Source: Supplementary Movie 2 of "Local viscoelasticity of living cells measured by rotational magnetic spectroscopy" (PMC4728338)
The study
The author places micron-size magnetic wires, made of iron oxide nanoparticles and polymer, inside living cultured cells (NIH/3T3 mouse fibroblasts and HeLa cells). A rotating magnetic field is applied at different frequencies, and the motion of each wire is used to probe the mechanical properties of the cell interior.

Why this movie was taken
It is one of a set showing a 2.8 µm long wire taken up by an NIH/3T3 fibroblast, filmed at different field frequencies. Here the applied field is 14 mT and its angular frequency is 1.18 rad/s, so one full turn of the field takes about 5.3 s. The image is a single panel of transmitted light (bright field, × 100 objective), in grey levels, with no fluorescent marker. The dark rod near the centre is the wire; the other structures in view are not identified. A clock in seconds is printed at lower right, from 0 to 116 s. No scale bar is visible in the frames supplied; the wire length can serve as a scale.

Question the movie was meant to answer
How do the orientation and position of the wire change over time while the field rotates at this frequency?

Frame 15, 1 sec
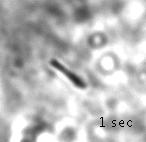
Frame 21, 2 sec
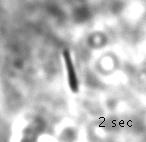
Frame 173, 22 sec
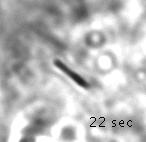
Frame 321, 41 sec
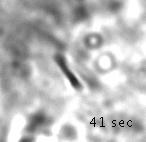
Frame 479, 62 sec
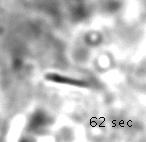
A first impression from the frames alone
The wire's thin tip seems to come away from the elongated body just before the cytoplasm yields. The frames show the thin tip meeting the near end of the elongated body when the wire is near upright (frames 21, 103, 206). At frame 283 wire and body form one continuous curve. By frame 308 the thin tip has retreated about 0.5 µm from its frame 206 place, while the thick tip has hardly moved. The jump at 43-44 s follows within a few seconds. My inference is that a local contact or tether at this tip helped to hold the swing and that its loss allowed the burst, so the yielding would be failure of one contact and not bulk flow. Tilt of the thin end out of focus could also shorten the image and break the apparent contact.

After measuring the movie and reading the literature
Wire tip retreats; no sign it was tethered
In one movie of a magnetic rod swinging inside a cell, the rod's tip seems to let go of a nearby structure before the rod slips forward, but the tip also parted from it on nearly all earlier swings and the slipping had begun before the extra gap appeared; the gap probably reflects the rod tilting out of the image plane, which could not be tested directly.

No z-stack exists, so whether the wire tilted, or ever touched the body, is untested. What follows rests on one wire and one event.

The wire is driven by a field too fast to follow, so it swings forward and snaps back twice per field turn. The first reader saw its thin tip apparently leave an elongated body just before the wire slipped forward, and proposed that a contact had been holding it.

The retreat is real. From about frame 295 the upper tip, when upright, sits about 0.4 µm lower, while the lower tip hardly moves, and apparent length falls from about 40.5 to 34.5 and then 30 px. It is the only cycle with a length drop of 2 px or more. Background focus and position are steady then; a separate focus disturbance comes at 343-347.

A holding contact is not supported. In 12 of 13 earlier swings the tip parted from the body by at least 0.15 µm more than its closest approach before the swing stopped, and in 9 of 13 by at least 0.3 µm. The continuous curve at frame 283 is one sampled frame, though it was the closest pass of all, 0.11 µm. The body shows no pull at the forward limit; small shifts of about 0.03-0.04 µm exist near closest approach and after 295, the latter towards the wire, so not a recoil away.

Timing is split. The forward limit advanced from 72° to 53° by frame 293, before shortening. The larger jump at 337-341 followed the retreat by about 5 s, so the reader's order holds for that jump. Of 8 slips of at least 12° after frame 90, only this one had such a retreat before it.

Tilt is my best explanation for the retreat, at about 70%. For it: a stiff rod shortens with its other end fixed, and the upper end later widens (6.0 to 10.0 px) and forks. Against it: when shortening starts, at frame 295, that end is no wider (6.2 px), and at upright it is only 6.5 px through 337. The author's Methods compute out-of-plane motion from apparent length. Both other movies have fading or shortened episodes; in Movie 3, one of two coincides with fast drift.

The paper reports oscillation and net rotation, not this event; Figure 3 plots other frequencies, and Figures 2, 4, 5 and 6 do not show it. The nearest paper opened is the source itself; what is left as new is only the timing of one retreat and one slip. An obstacle that the tip snaps past remains possible: passage near the body is faster than the field before the event, but stays fast after it. I score this low.

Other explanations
1) A contact or tether at the tip held the swing and failed (about 8%). For: extra gap precedes the larger jump (1 of 1); closest pass of all (0.11 µm) comes just before. Against: tip parted from the body in 12 of 13 earlier swings; the first 19° advance precedes the gap; 7 of 8 later-than-frame-90 slips lack a preceding retreat. The body's near patch shows no pull at the forward limit (-0.09±0.16, -0.07±0.19 px), about -0.5 px near closest approach in 189-253 (halo overlap may cause this), and a lasting shift of about +0.4, +0.5 px (0.04 µm) after 295, directed towards the wire, so not an elastic recoil away from it.
2) The body is an obstacle that the tip snaps past (about 15%). For: in frames 89-293 the wire moves 20-23° per sample at 100-120°, above the field's 17.4°, and late only 10-12°. Against: the fast passage persists after the gap opens (19-21°, n=4 intervals), and tilt also gives fast azimuthal change.
3) Refocus or stage drift: rejected at 295; a real focus disturbance occurs at 343-347.
4) Sliding along its own axis: mostly rejected, as the lower tip does not advance.

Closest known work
Nearest: PMC4728338 (opened), the source: same movie, same oscillation with net slip, and apparent length used for out-of-plane motion; left over is only the timing of one tip retreat relative to one slip burst. PMC13733821 (opened at passages): same wire method in MDCK cells, excludes non-internalised wires that are often slightly out of focus; no tip-contact event in the passages read. PMC7614090 (opened at passages): optically trapped particle in cytoplasm, pitch rotation and possible cytoskeletal fibre effects; passive, no slip. Seven searches and an eighth (37) found no report of a wire-tip contact failing.

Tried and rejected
Threshold tracker lost the wire in 36 frames; steepest-gradient ends gave bimodal lengths; both replaced by half-depth ends, which still give spurious values over 45 px around 560-680. Length-slip correlation: null, weak power. Upper-end width as a defocus test: mixed. Movie 3 lengths near 20 px are truncated profiles. Frames 1-25 unreliable. CORRECTION to my first version: I said later slips happened with the tip nowhere near the body. That holds for the slips at 381, 425 and 675 (closest 1.0-1.3 µm), but at 759, 801 and 843 a tip (by then the wire's other end) comes within 0.26-0.43 µm of the estimated body position, where the body is no longer clearly visible.

